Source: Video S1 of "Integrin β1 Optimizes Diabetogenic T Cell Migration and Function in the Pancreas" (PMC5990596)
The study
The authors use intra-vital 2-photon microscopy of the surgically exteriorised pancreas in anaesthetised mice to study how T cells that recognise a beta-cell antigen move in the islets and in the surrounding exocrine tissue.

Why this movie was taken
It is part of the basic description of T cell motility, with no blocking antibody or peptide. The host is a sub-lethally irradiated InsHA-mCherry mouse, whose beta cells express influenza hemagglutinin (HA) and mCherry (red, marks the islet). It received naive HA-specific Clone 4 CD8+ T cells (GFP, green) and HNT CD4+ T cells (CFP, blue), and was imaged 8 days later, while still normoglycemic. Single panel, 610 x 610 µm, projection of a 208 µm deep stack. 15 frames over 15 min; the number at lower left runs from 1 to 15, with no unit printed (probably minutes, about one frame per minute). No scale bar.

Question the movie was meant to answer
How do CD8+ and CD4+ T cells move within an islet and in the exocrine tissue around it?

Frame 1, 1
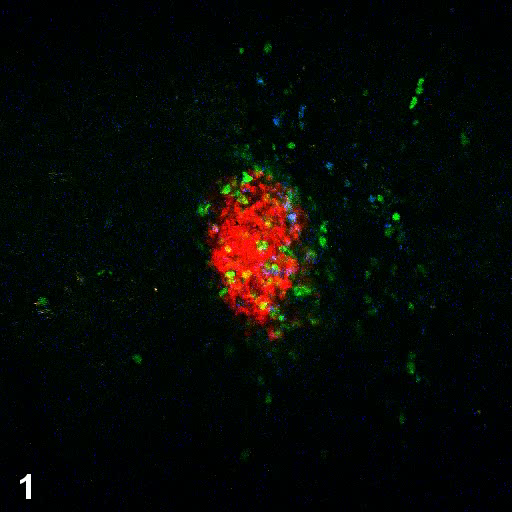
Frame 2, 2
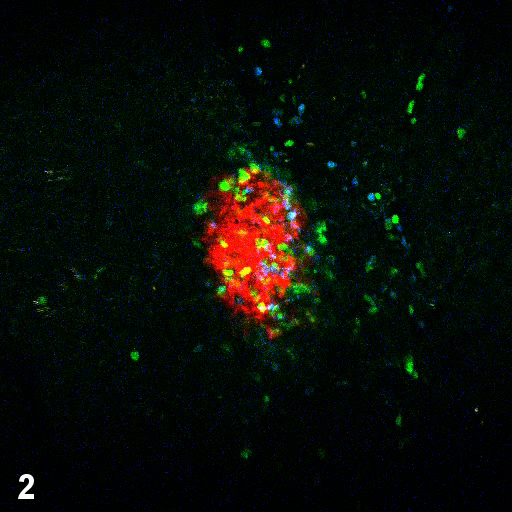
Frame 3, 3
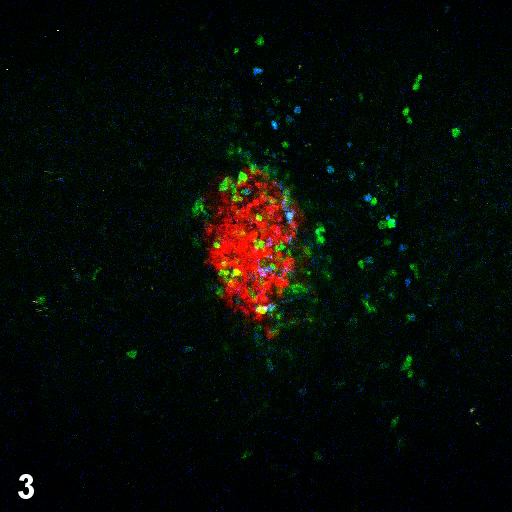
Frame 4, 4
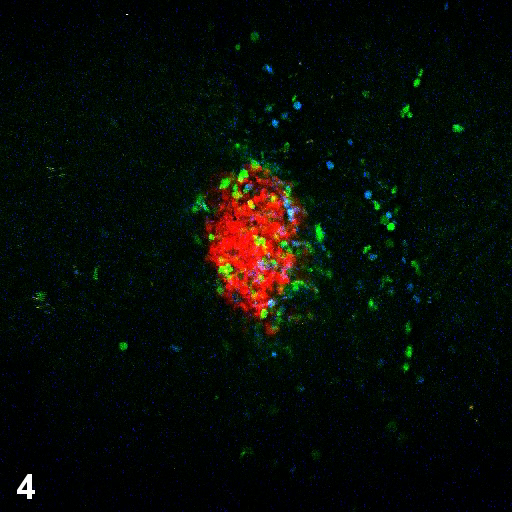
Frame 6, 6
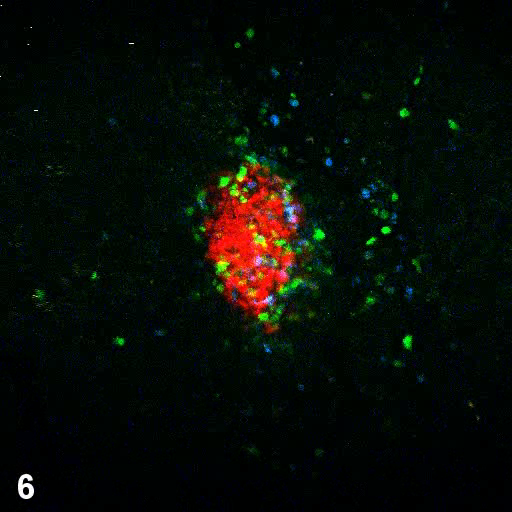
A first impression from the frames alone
A lasting mixed patch of CD4+ and CD8+ signal inside the islet. Seen: a patch of CFP signal partly surrounds or adjoins a GFP spot within the mCherry mass. It recurs in the same place relative to the islet through most of the movie, although late images are poor. Established: CD4+ cells need peptide on MHC class II, which beta cells are not expected to supply in quantity. Inference: an islet-resident macrophage or dendritic cell presenting HA could gather both T cell types here. This differs from the brief exocrine pairings and from the group at the islet edge.

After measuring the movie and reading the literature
Two T cell types linger together in islet
In one islet in one movie, a small spot keeps signal from helper T cells and, beside it, a killer T cell for 12 of 12 usable frames, but the flattened images cannot show whether the cells touch or whether a third cell holds them.

The movie cannot test the proposed cause. It labels no presenting cell, flattens 208 um of depth, includes no class II blockade, and none of five other movies shows an islet. What follows concerns one patch in one islet.

The patch is real. Its CFP stays three to seven times above neighbouring islet tissue through frame 14. CFP cells in this movie also appear in the GFP channel at 0.6 of their blue level (117 cells). Allowing for that, the left half is close to pure CD4+ signal in frames 2-8, while the right half has too much green for CFP alone in 12 of 12 frames, with a traceable GFP spot in all 12. The nearest CFP peak lies 3-11 um from it in 11 of 12 frames, about a cell width. A CD8+ cell beside CD4+ signal, in projection, is therefore likely.

The CFP part is not fixed: a bar in frames 1-3 becomes an L reaching the central CD8+ site in frames 8-12. That looks like CD4+ cells crawling or changing shape nearby. Frames 13-15 are too compressed to use.

Is the pairing more than crowding? Across the islet, lasting overlap greatly exceeded shifted controls before spill correction, but in none of 12 variants afterwards (p 0.12 or more). A random point in the right half has CFP within 16 px in all 12 frames 61% of the time. Two results go the other way. The test missed a single implanted pair and found only two or more, so it cannot dismiss one genuine site. And the two GFP maxima in this patch rank first and second of 16 for surrounding CFP, although one may be spill residue and the patch was chosen by eye.

I favour crowding of slow T cells, at about 65%, over a presenting cell, at about 28%. Both are expected here. The source paper shows restrained motion of both cell types in islets and CD11c and F4/80 cells within them. The group's preceding paper, in the same mice, reports over 80% arrest of both types in islets, three-cell CD4/CD8/APC contacts in exocrine tissue, and less arrest in islets after class II blockade.

What would remain new is only a lasting three-cell site inside the islet. The original z-stacks would show whether the colours share a plane, and a CD11c or CX3CR1 reporter would show whether a presenting cell is there. Interest is low: an ordinary co-location with an untested, largely anticipated explanation.

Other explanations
1. Class II+ macrophage or DC holding both cell types, about 28%. For: ranks 1st-2nd of 16 in CFP neighbourhood; dense CD11c and F4/80 in and around islets at day 8; anti-class II lowers CD4+ arrest, and arrest in islets, in the sister paper. Against: the CFP part moves and reshapes; overlap not above shifted controls. Untested: no APC label, no z.
2. CFP bleed-through alone, about 3%. For: left half near CFP-only colour in frames 2-8. Against: right half G/B 1.3-2.0 in 12 of 12 frames.
3. Autofluorescence, vessel or matrix, about 4%. For: dim, elongated, long-lived. Against: changing pattern; second harmonic collected below 410 nm. No untransferred control movie exists, so not excluded by test.
4. Codec copying: adds to stability after about frame 7, spoils frames 13-15, cannot explain frames 1-6.

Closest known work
PMC5778106 (opened), same group, mice, cells and day: arrest above 80% for both types in islets; 27% of CD4+ and 9% of CD8+ cells in three-cell contacts with CD11c+ APCs on single planes; anti-class II lowers arrest in exocrine and endocrine tissue. Left as new: only a lasting site inside an islet, since three-cell contacts were counted in fixed exocrine tissue.
PMC6365440 (opened by keyword): 75.0% of intravascular BDC-2.5 CD4 T cells in NOD islets directly contact CD11c+ cells; entry stage, no CD8 cells in passages read.
PMC10858872 (opened by keyword): CD4+, CD8+ and type-1 DC clusters in liver; other organ.
PMC5938291 (not opened, search abstract): islet macrophages capture beta cell granules, tested with CD4+ T cells.

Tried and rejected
Raw overlap test looked decisive (508 px against null median 90) but vanished after CFP unmixing. My first statement that CFP and GFP lie 12-19 um apart applied only to the main CFP peak; the nearest peak is usually 3-11 um away. The chance test alone cannot reject this one site, shown by implants. Right-edge band and, after frame 3, the lower crescent are essentially CFP alone. A check failed on a script error. Exocrine site counts used fixed thresholds without a null.

